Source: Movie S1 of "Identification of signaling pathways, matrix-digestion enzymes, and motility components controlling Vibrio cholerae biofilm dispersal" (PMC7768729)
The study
The authors use brightfield time-lapse microscopy to follow the biofilm lifecycle of V. cholerae (wild type O1 El Tor C6706str2) inoculated at low cell density onto glass coverslips. An imaging screen of transposon mutants picked out genes to test for roles in the lifecycle, including how cells leave biofilms.

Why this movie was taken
In-frame deletions of the screened genes were made and imaged alongside wild type. Eleven labelled panels, one strain each. Top row: WT, ΔbipA, ΔcdgG. Middle: ΔcdgI, ΔrocS, ΔmbaA, ΔpotD1. Bottom: ΔdbfS (a putative histidine kinase), ΔrbmB (a putative polysaccharide lyase), ΔlapG (a periplasmic protease), ΔcheY3 (a chemotaxis response regulator). Label colour gives the gene's class: blue, signal transduction; green, matrix degradation; red, motility; white, wild type. Brightfield, with no fluorescent marker. The printed clock runs from 01:30 h to 16:00 h; the paper counts time from inoculation. Scale bar 100 µm.

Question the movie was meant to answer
How does the amount of biofilm on the surface change over time in each deletion strain, and does it differ from wild type?

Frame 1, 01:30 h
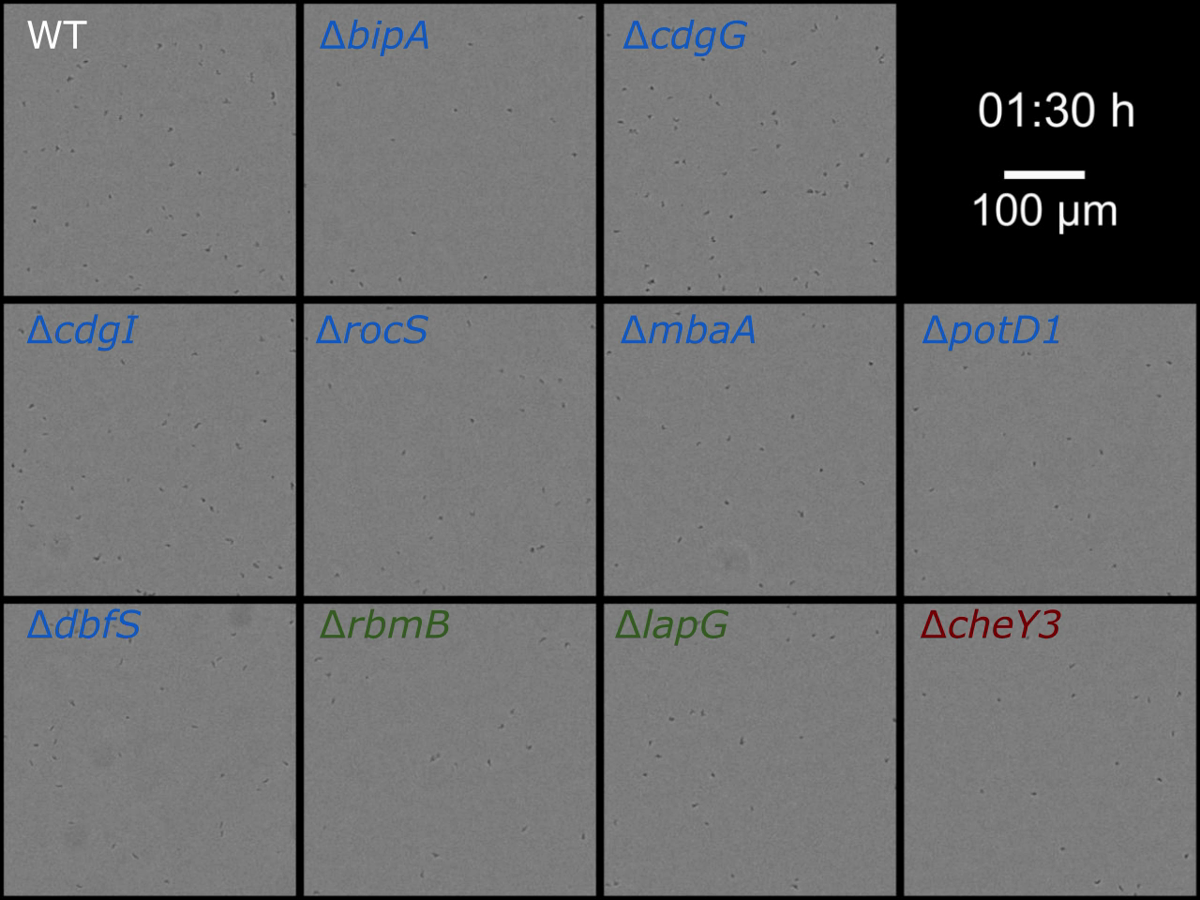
Vibrio cholerae is just founding its biofilms: each strain has only scattered, mostly single or paired rod-like cells on the glass, with no clusters large enough to be microcolonies. From other work, founder cells swim with a polar flagellum and attach with the help of MSHA pili. They then divide inside a matrix of Vibrio polysaccharide (VPS) and proteins such as RbmA, RbmC and Bap1. High cyclic-di-GMP favours matrix production, whereas quorum sensing at high density, together with starvation, favours dispersal.

Leaving should require cells to sense the change, loosen matrix or adhesins, and swim out, and the deletions probe these steps. Several signalling genes act in cyclic-di-GMP or polyamine sensing (MbaA, PotD1), and DbfS is a putative sensor kinase. RbmB cuts VPS [PMC11637428], LapG cleaves surface adhesins, and CheY3 lets the flagellar motor switch direction. A mutant that builds normally but keeps its biomass late would point to a dispersal defect.

All eleven strains have cells at the surface, so none of these genes is strictly needed to reach it. WT, ΔcdgG and ΔcdgI have about 50 to 60 founders each, against about 15 to 25 in ΔbipA, ΔpotD1 or ΔcheY3, but with one field each, uneven seeding could explain that. ΔdbfS founders are already thinner and more elongated, about 2.1 times longer than wide against about 1.4 to 1.8 elsewhere, so its cells are longer or stay joined from the start. Brightfield does not reveal matrix here, so whether secretion has begun is unknown.

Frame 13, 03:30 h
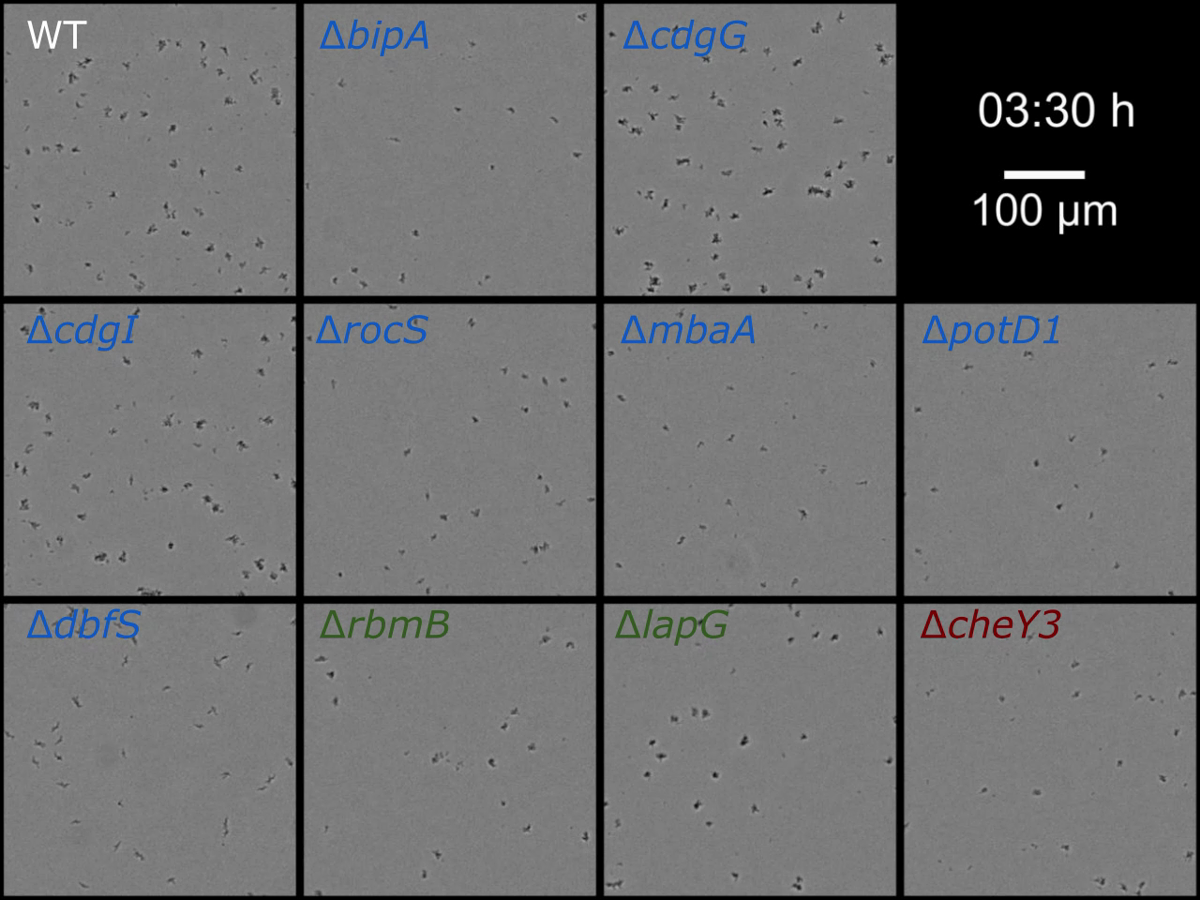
Attached founders are now dividing and keeping their daughters beside them, so single cells and pairs have become small multicellular clusters, the first microcolonies. Clusters sit where founders sat two hours earlier and enlarge gradually, so local growth accounts for most of the gain, rather than new cells landing. Retention of daughters fits early matrix and adhesin production, though neither is visible here. No strain shows a loss of biomass; dispersal is not yet being tested.

WT, ΔcdgG and ΔcdgI lead in coverage, partly from their many founders, but each of their founders has also gained more (about 4.5 to 5 times its starting darkness). ΔmbaA gains least per founder, about 2.3 times, which could mean slower growth or more daughters leaving. ΔbipA, ΔpotD1, ΔcheY3 and ΔdbfS gain about threefold. ΔlapG clusters are compact and dark, perhaps because adhesins that LapG would cleave hold daughters more tightly. ΔdbfS founders, elongated from the start, instead grow into thin, bent threads about 15 µm long, suggesting longer cells, incomplete separation or end-to-end chaining; brightfield at this scale cannot distinguish these.

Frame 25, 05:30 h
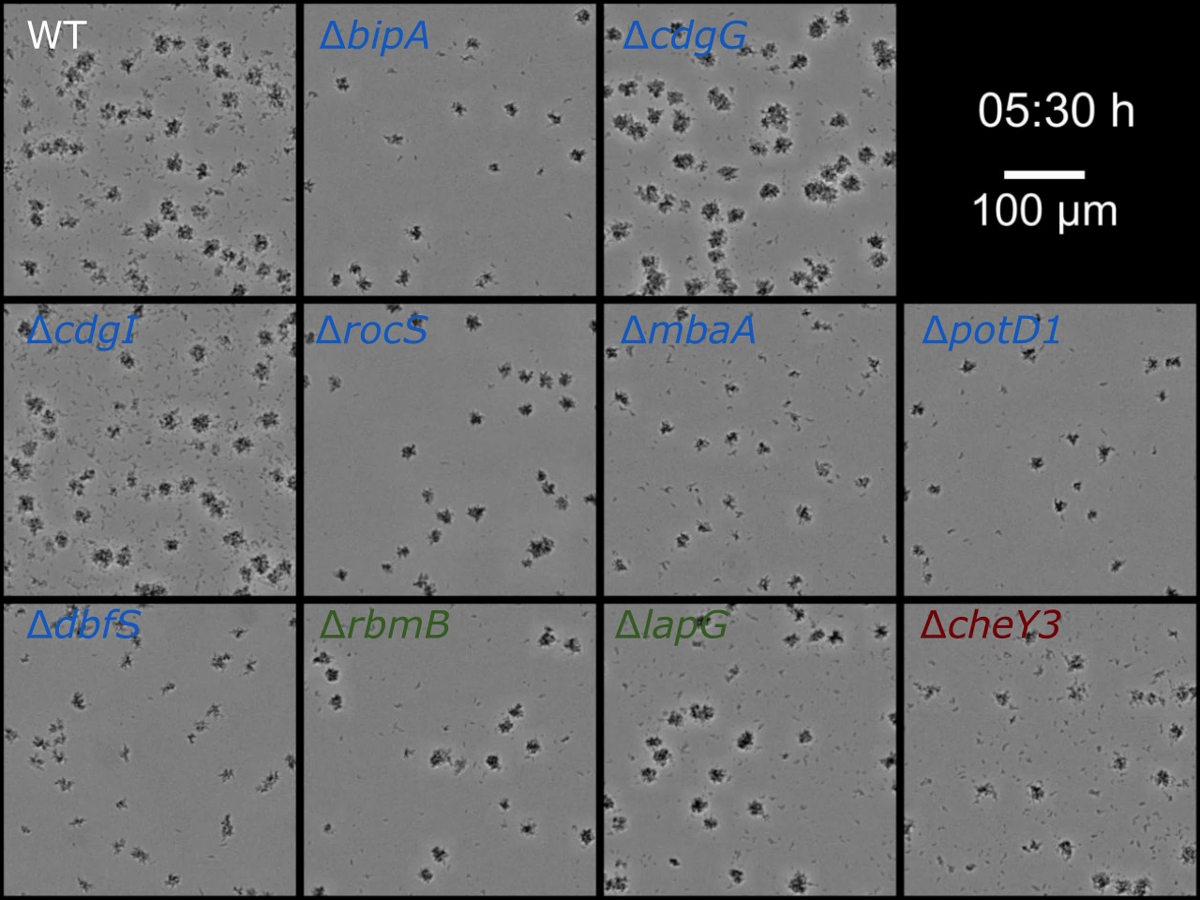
Microcolonies are now growing into dense, multicellular biofilms, as dividing cells add biomass faster than any are lost. In every strain the clusters darken and widen where they already sat, and neighbours in WT, ΔcdgG and ΔcdgI begin to touch. Darkening suggests that cells are stacking off the glass as well as spreading, probably held by matrix.

A second population settles on the glass between clusters from about 04:30: scattered single cells, most abundant in ΔcdgI and WT, fewer in ΔcheY3, ΔcdgG, ΔlapG and ΔmbaA, and sparse in ΔrocS, ΔdbfS and ΔbipA. About nine in ten of those in WT, ΔcdgI, ΔcheY3, ΔlapG and ΔmbaA are still in the same place half an hour later, so they are attached rather than swimming past, while new ones keep appearing at empty sites. They could be daughters that were not retained or swimmers landing from the growing planktonic population. Because clusters keep enlarging, this is not net dispersal. Strains with more founders tend to have more singles, as expected if both reflect the number of cells present, but well-seeded ΔdbfS has almost none, so its cells are either better retained or less motile.

ΔdbfS threads have thickened into irregular clumps, so its odd early form does not prevent biofilm growth. ΔlapG's compactness is no longer distinctive, as ΔrocS and ΔrbmB look similar.

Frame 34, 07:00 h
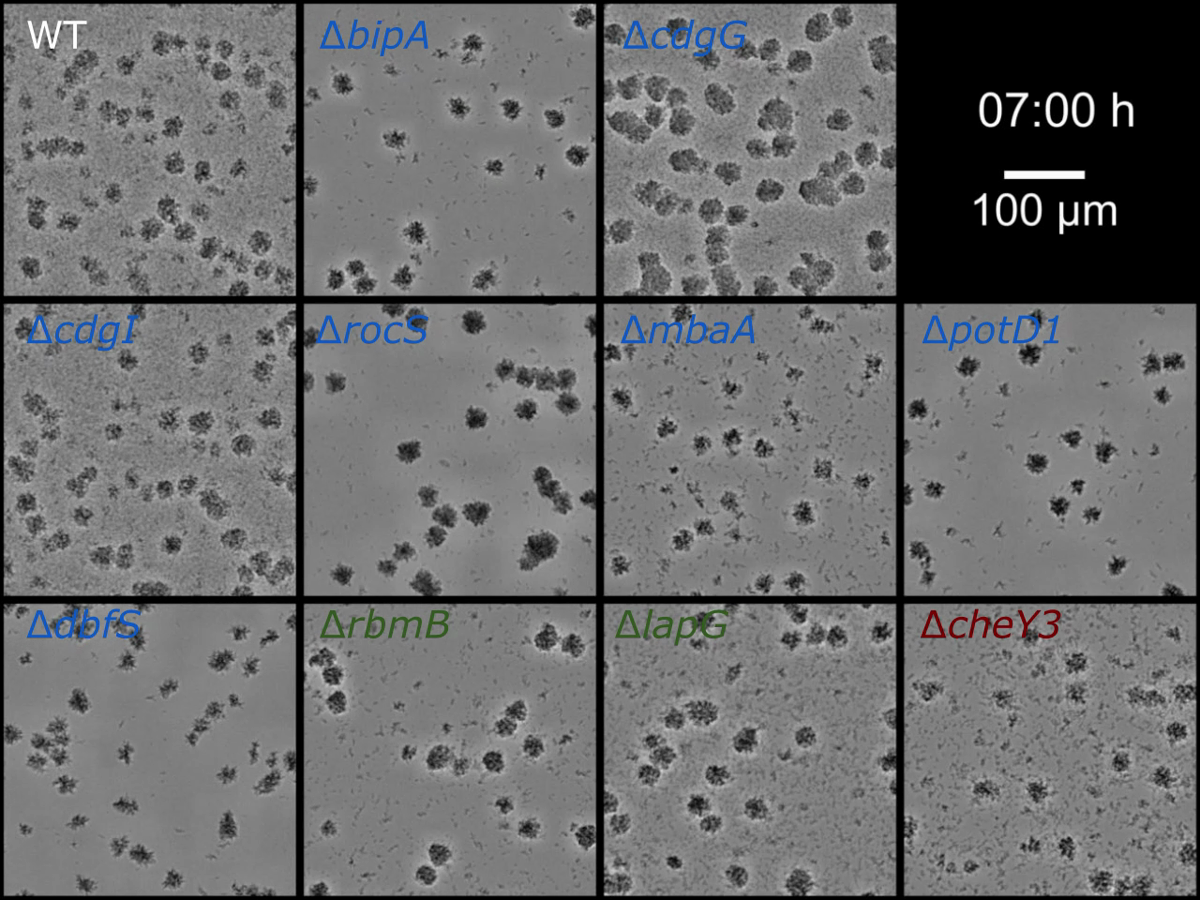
The strains are now dividing their growth differently between biofilm and attached single cells. WT and ΔcdgI clusters still widen, from about 6 to 9 µm and from about 7 to 11 µm in radius, but their gain slows after 06:30 while single cells fill the space between them. The carpet forms from singles that held their places until about 06:00. By 07:00 a growing share have moved or been replaced, so cells are probably exchanging with, or lying under, a dense planktonic population. The clusters look paler, but the overlying cells could lower contrast, so this is slowing growth rather than dispersal.

ΔcdgG, with a similar number of founders, expands further into broad, rounded, merging colonies, so crowding alone does not explain WT's slowdown. ΔrocS biofilms double in radius, stay dark and leave the glass almost bare. Both proteins belong to the cyclic-di-GMP family, so higher matrix output or better daughter retention is plausible.

ΔbipA and ΔdbfS are still building dense clusters. Single cells now multiply around ΔlapG, ΔcheY3 and ΔmbaA, and appear around ΔbipA, so its earlier clean glass was partly a matter of timing. Release in the dispersal-related mutants remains untested.

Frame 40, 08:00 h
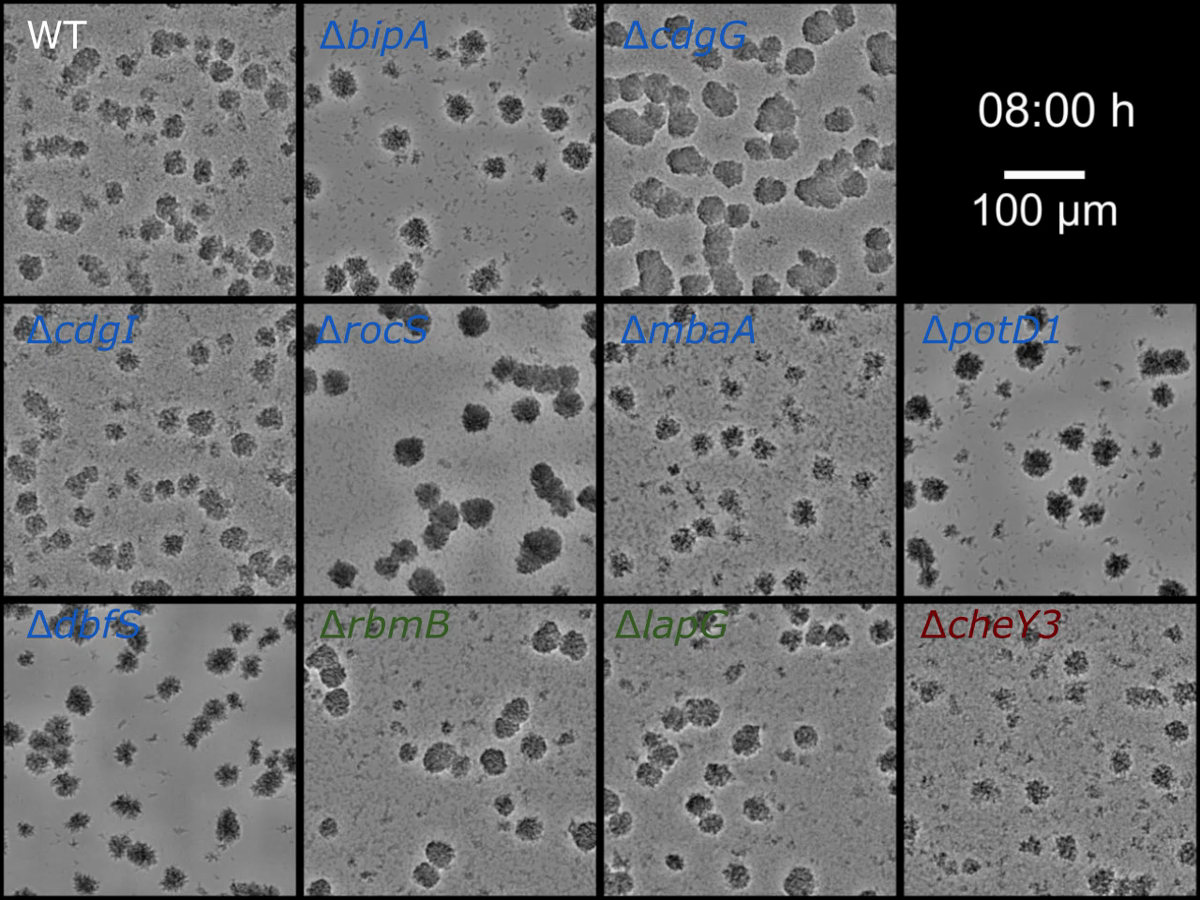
The strains are approaching the end of growth at different times. WT and ΔcdgI clusters hold their positions and widen only slightly among a persistent carpet of cells, whose members no longer keep their places between half-hours much better than chance, so cells are exchanging there or being overlain. ΔcheY3 and ΔlapG also gain little as their carpets thicken. This pairing suggests that growth is moving out of biofilms as nutrients fall and autoinducers build up, though neither is measured here.

A thick carpet does not by itself stop a cluster, however: ΔmbaA and ΔrbmB clusters still widen by about a third or more while single cells fill their open glass. ΔpotD1 and ΔbipA, with fewer founders, are also still building: their clusters widen, and ΔpotD1's small groups between clusters enlarge, so conditions there still favour attached growth. A lower population density could explain this without a role for either gene. That explanation fails for ΔcdgG, whose crowded colonies keep spreading and fusing, and fits poorly for ΔdbfS, which is well seeded yet still thickening on nearly clean glass. In other work cells lacking DbfS make more VPS and are often non-motile [PMC12714742], which would fit both. ΔrocS also keeps expanding, now with a faint haze of cells. No strain has clearly lost its clusters, so dispersal remains untested.

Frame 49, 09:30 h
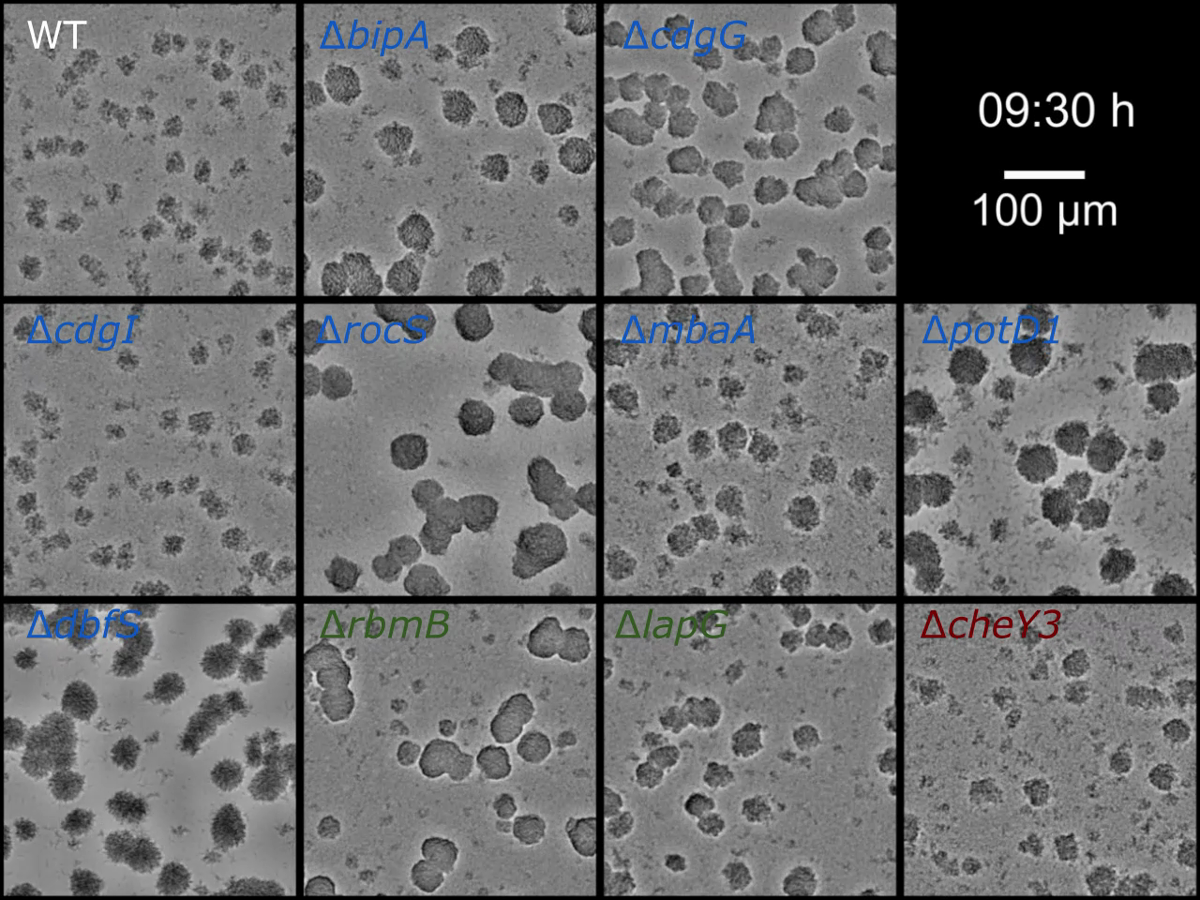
WT and ΔcdgI have begun net dispersal: cells are now leaving their biofilms faster than division replaces them. Clusters stay in place but from about 08:30 become smaller, paler and ragged, WT's shrinking from about 12 to 9 µm in radius by 09:30. The carpet between them thins by about half too, so overlying cells no longer explain the paling. Loss from the margins suggests that peripheral cells escape first, as single-cell imaging has shown for WT, where the cells left behind also draw inward [PMC11627390]; some of the shrinkage may therefore be compression. Starvation and quorum sensing, with falling cyclic-di-GMP, probably drive release; ΔcdgI's similar timing argues that CdgI is not needed to start it.

ΔcdgG stops expanding but keeps its broad colonies, so it is either later or releases poorly. ΔlapG and ΔcheY3 mostly hold their clusters. ΔrbmB's still widen, from about 14 to 19 µm, and become smooth and fused, perhaps because uncut matrix keeps cells packed.

ΔbipA, ΔpotD1, ΔrocS, ΔmbaA and ΔdbfS still build. ΔpotD1 and ΔbipA now shed or gather more single cells and small groups, whereas ΔdbfS thickens over nearly clean glass.

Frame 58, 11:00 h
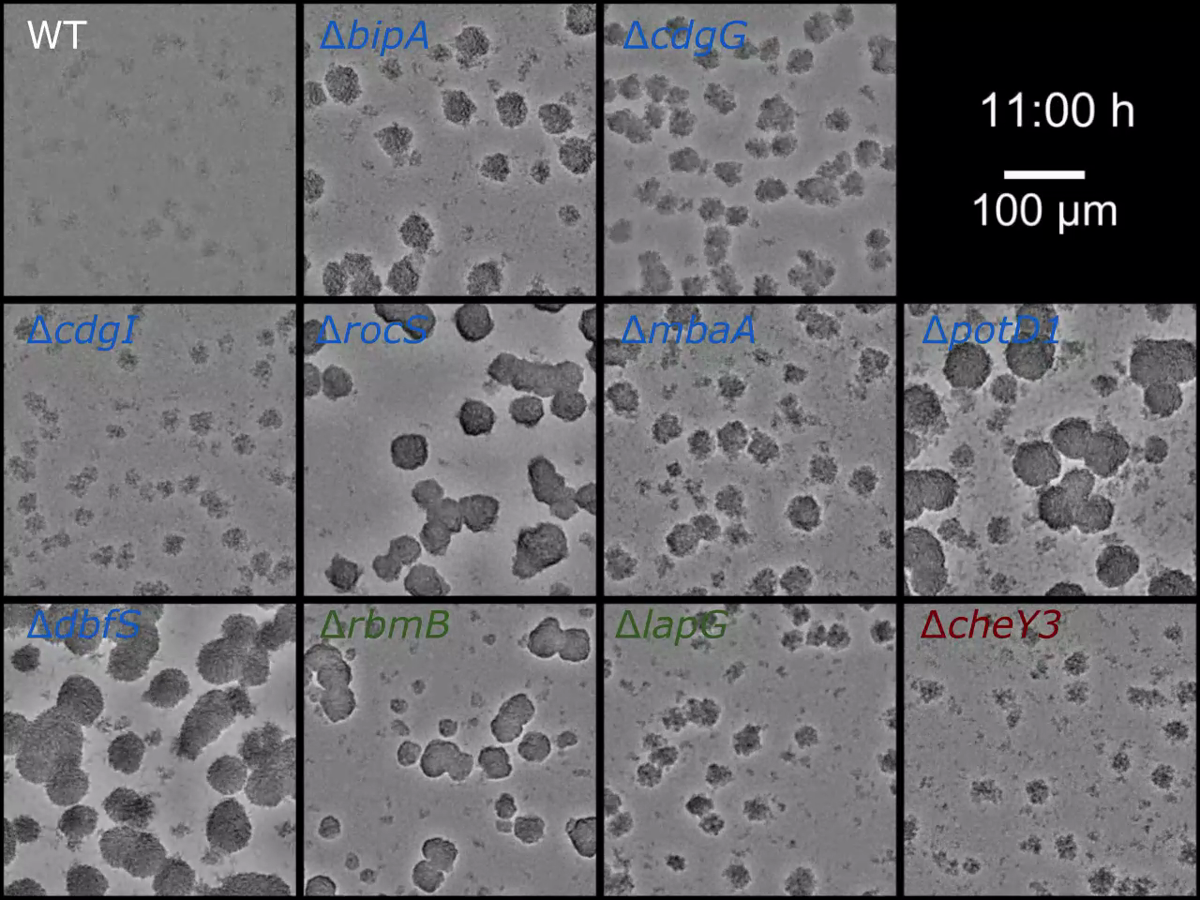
WT biofilms are emptying almost completely: their clusters lose darkness fastest between about 09:30 and 10:30, and by 11:00 only faint remnants stay where they stood. The clusters fade in place rather than sliding off whole, which fits escape of individual cells through a loosened matrix. Loss is no longer confined to the margins, so most core cells now leave as well. In other work about a quarter of WT cells never leave, mostly in the core [PMC11627390], and the remnants may be such cells. ΔcdgI pales but keeps recognizable clusters, so CdgI is not needed to start dispersal, but its loss may slow it.

ΔcdgG has begun losing cells, mainly after 10:30: its fused colonies turn ragged and pale, and gaps reopen, so it was late rather than blocked. ΔlapG and ΔcheY3 clusters also shrink and fray, but much biomass remains, consistent with slower adhesin release or poor escape by swimming. The carpet of single cells clears around most strains, but much of it stays around ΔpotD1.

ΔbipA, ΔmbaA and ΔrocS have stopped expanding, with the first slight recession in ΔbipA, while ΔrbmB's smooth clusters barely change, as expected if uncut matrix retains cells. ΔpotD1 and especially ΔdbfS still widen and fuse, so attached growth there continues well past WT's switch to release.

